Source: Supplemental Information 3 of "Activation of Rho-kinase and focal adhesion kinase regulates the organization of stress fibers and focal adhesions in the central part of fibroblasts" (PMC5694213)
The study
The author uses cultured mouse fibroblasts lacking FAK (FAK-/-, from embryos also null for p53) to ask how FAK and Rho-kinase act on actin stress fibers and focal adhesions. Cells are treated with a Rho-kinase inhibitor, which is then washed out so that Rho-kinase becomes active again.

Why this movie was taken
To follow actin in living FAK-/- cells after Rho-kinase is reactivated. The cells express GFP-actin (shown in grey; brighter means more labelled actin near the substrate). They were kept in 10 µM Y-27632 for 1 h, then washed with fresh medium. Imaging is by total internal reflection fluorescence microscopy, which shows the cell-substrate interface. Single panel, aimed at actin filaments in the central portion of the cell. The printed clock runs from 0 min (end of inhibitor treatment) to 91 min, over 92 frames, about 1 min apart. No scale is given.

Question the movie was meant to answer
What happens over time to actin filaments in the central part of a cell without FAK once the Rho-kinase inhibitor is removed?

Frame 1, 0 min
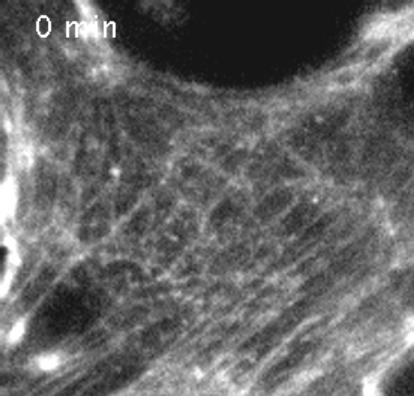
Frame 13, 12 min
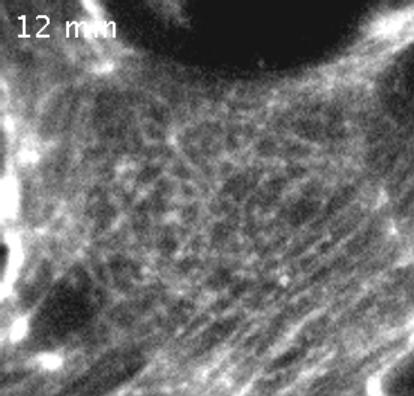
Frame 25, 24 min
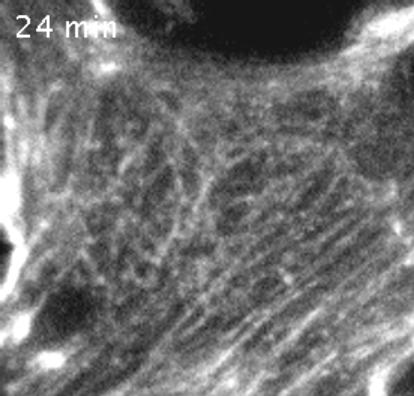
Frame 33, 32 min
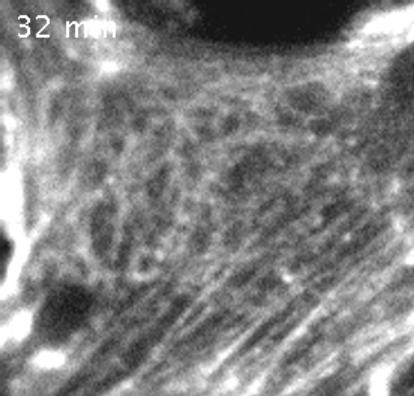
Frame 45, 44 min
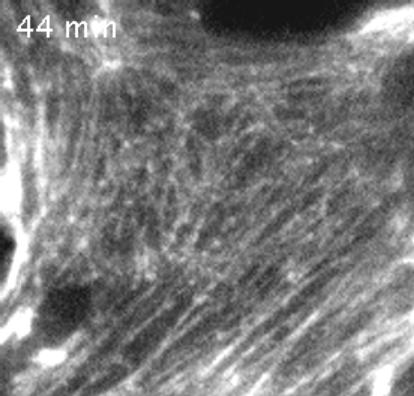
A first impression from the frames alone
Three separate dark zones shrink and then grow again on a similar schedule. Seen: the dark area beyond the concave margin retreats until about 65 to 70 min. The dark area at the far flank corner fills with actin by about 46 to 55 min. The side-edge patch becomes smaller and more compact by about 46 to 56 min. All three are dark or wider again by 85 to 91 min, the patch having spread toward the flank from about 66 to 71 min. Inference: a shared cause, such as the lower surface first flattening onto the glass and then peeling away, would explain this more simply than three local actin events. It would also recast the margin's advance and return as a change in the cell's footprint. Local filament loss at each site remains possible.

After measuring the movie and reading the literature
Three dark zones do not share one schedule
In one cell filmed after a drug was washed out, three dark areas all shrink at first, but they turn back at different times and one never gets darker than it began, so a single flattening and peeling of the whole cell is not shown.

Two tests come first. Telling lifting from actin loss needs a contact marker, and a repeat needs a second cell; neither exists here. The test that could be run, comparing turning points after correcting for brightness, went against the claim. Everything below concerns one FAK-null cell.

The first reader saw three dark zones shrink and regrow together after Rho-kinase inhibitor washout, and suggested that the lower surface flattens and then peels. Shrinking holds in three of three zones. A real return holds in two, and they do not share a turning time.

The low-power supplement is the same cell, 55 frames offset. Only the concave zone lies outside the cell; corner and patch are dim holes within it. The concave edge advances about 70 pixels by frame 65, holds to frame 85, then withdraws about 30 pixels in six minutes, while filaments along it keep moving outward and fade. The corner hole narrows by about a third, stays small to about frame 57, and is widening by frames 65-69, some 20 minutes before the edge returns. The patch shrinks about 40% to frame 57. Its apparent regrowth is a neighbouring strip going dim; the patch never becomes darker than it began.

Part of the apparent synchrony is shared brightness. Between frames 67 and 76 four of four off-cell specks dim (two of them reliable), alongside the cell centre, flank and patch. Focus or illumination is the likely cause, but this is inferred. The corner falls further than the reliable specks, so local loss is added. The earlier brightening at frames 33-41 is less clearly optical, because the specks do not follow it well.

One shared event survives, in two zones. A grid test found 22 of 257 tiles keeping under 35% of their signal between frames 80-84 and 88-92: 14 along the margin, four in the corner, four among flank fibres, none of three at the patch. Equally dim tiles elsewhere kept over 80%, so uniform dimming does not explain it. Whether the edge lifts, retracts or merely loses actin is untested. Height measurements in fibroblasts show that Rho-pathway drugs shift basal actin with the membrane unchanged (PMC8834639), so dim TIRF actin does not prove peeling.

The paper shows these frames in Fig. 4 and reports only that central actin rises and disappears; its full text discusses neither the dark zones nor optical dimming. What is left as new is small: a descriptive late joint loss at margin and corner in one cell.

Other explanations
(a) Lower surface flattens then peels, all 3 zones together. For: common early shrinkage; late joint loss at 2 of 3. Against: unequal turning points; patch not re-darkened; diffuse central signal persists (about 28-36 at f77-92). About 10%. A narrower form, margin and corner lifting or retracting together at f83-92: about 30%, untested for contact.

(b) Entirely optical or display artefact (focus, light, bleaching, clipped black level). For: 4 of 4 specks dim at f67-76; background clipped to one value. Against: steady edge motion, trackable filaments, and late loss confined to 22 of 257 tiles while equally dim tiles keep over 80%. About 15% as the whole story.

(c) Actin loss with contact unchanged. For: filaments vanish before the edge moves; PMC8834639 finds ROCK-pathway drugs change actin height with membrane height unchanged. Against: a moving edge, about 30 px in 6 min. Not separable from lifting with one actin label; it is one version of the best explanation.

(d) Stage drift. Specks move about (-5,+7) low-power px, i.e. 11 px up and 16 right at high power, while cell features give about (-3 to 0, -2 to +1.5). This disagreement is unexplained; the shift is too small for the advance and too gradual for the return. Under 5%.

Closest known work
Nearest opened: PMC8834639 (passages). In fixed NIH 3T3 fibroblasts, 10 uM Y-27632 for 1 h lowers basal actin height (97 vs 114 nm) and a Rho activator raises it (124 nm), membrane height unchanged. Same drug and cell type; no washout time course, no FAK loss, no dark zones.
PMC5694213 (source, opened): same movie; reports rise and loss of central actin, not the zones.
PMC8391736 (opened, passages): concave actin arcs between adhesions and myosin II; U2OS cells, micropatterns, no washout.
PMC4728310 (opened, passages): contractility in PTP1B-null cells; loosely related.
Not opened (openings only): PMC3718327, PMC4714978, PMC7877910, PMC9678867.
Left as new: only the descriptive late joint loss at margin and corner in 1 cell, cause untested.

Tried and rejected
Raw zone means as timing evidence: rejected, all regions share the f33-41 rise and f67-77 fall. Debris by the margin as reference: rejected, nearly flat peak and my first box caught the cell edge. Specks B and D: faint or erratic, used only for direction of change. Speck-normalised intensities (patch rising to f92, corner peaking f57): rejected, because specks may bleach differently. A fourth hole in the low-power view: shrinks 742 -> 184 by f61, then joins the exterior, so no return time; its shrinking fits the common early phase. Cell-feature drift: inconsistent with specks. My earlier statement that the late loss belongs only to margin and corner: narrowed after the grid test found 4 flank tiles.

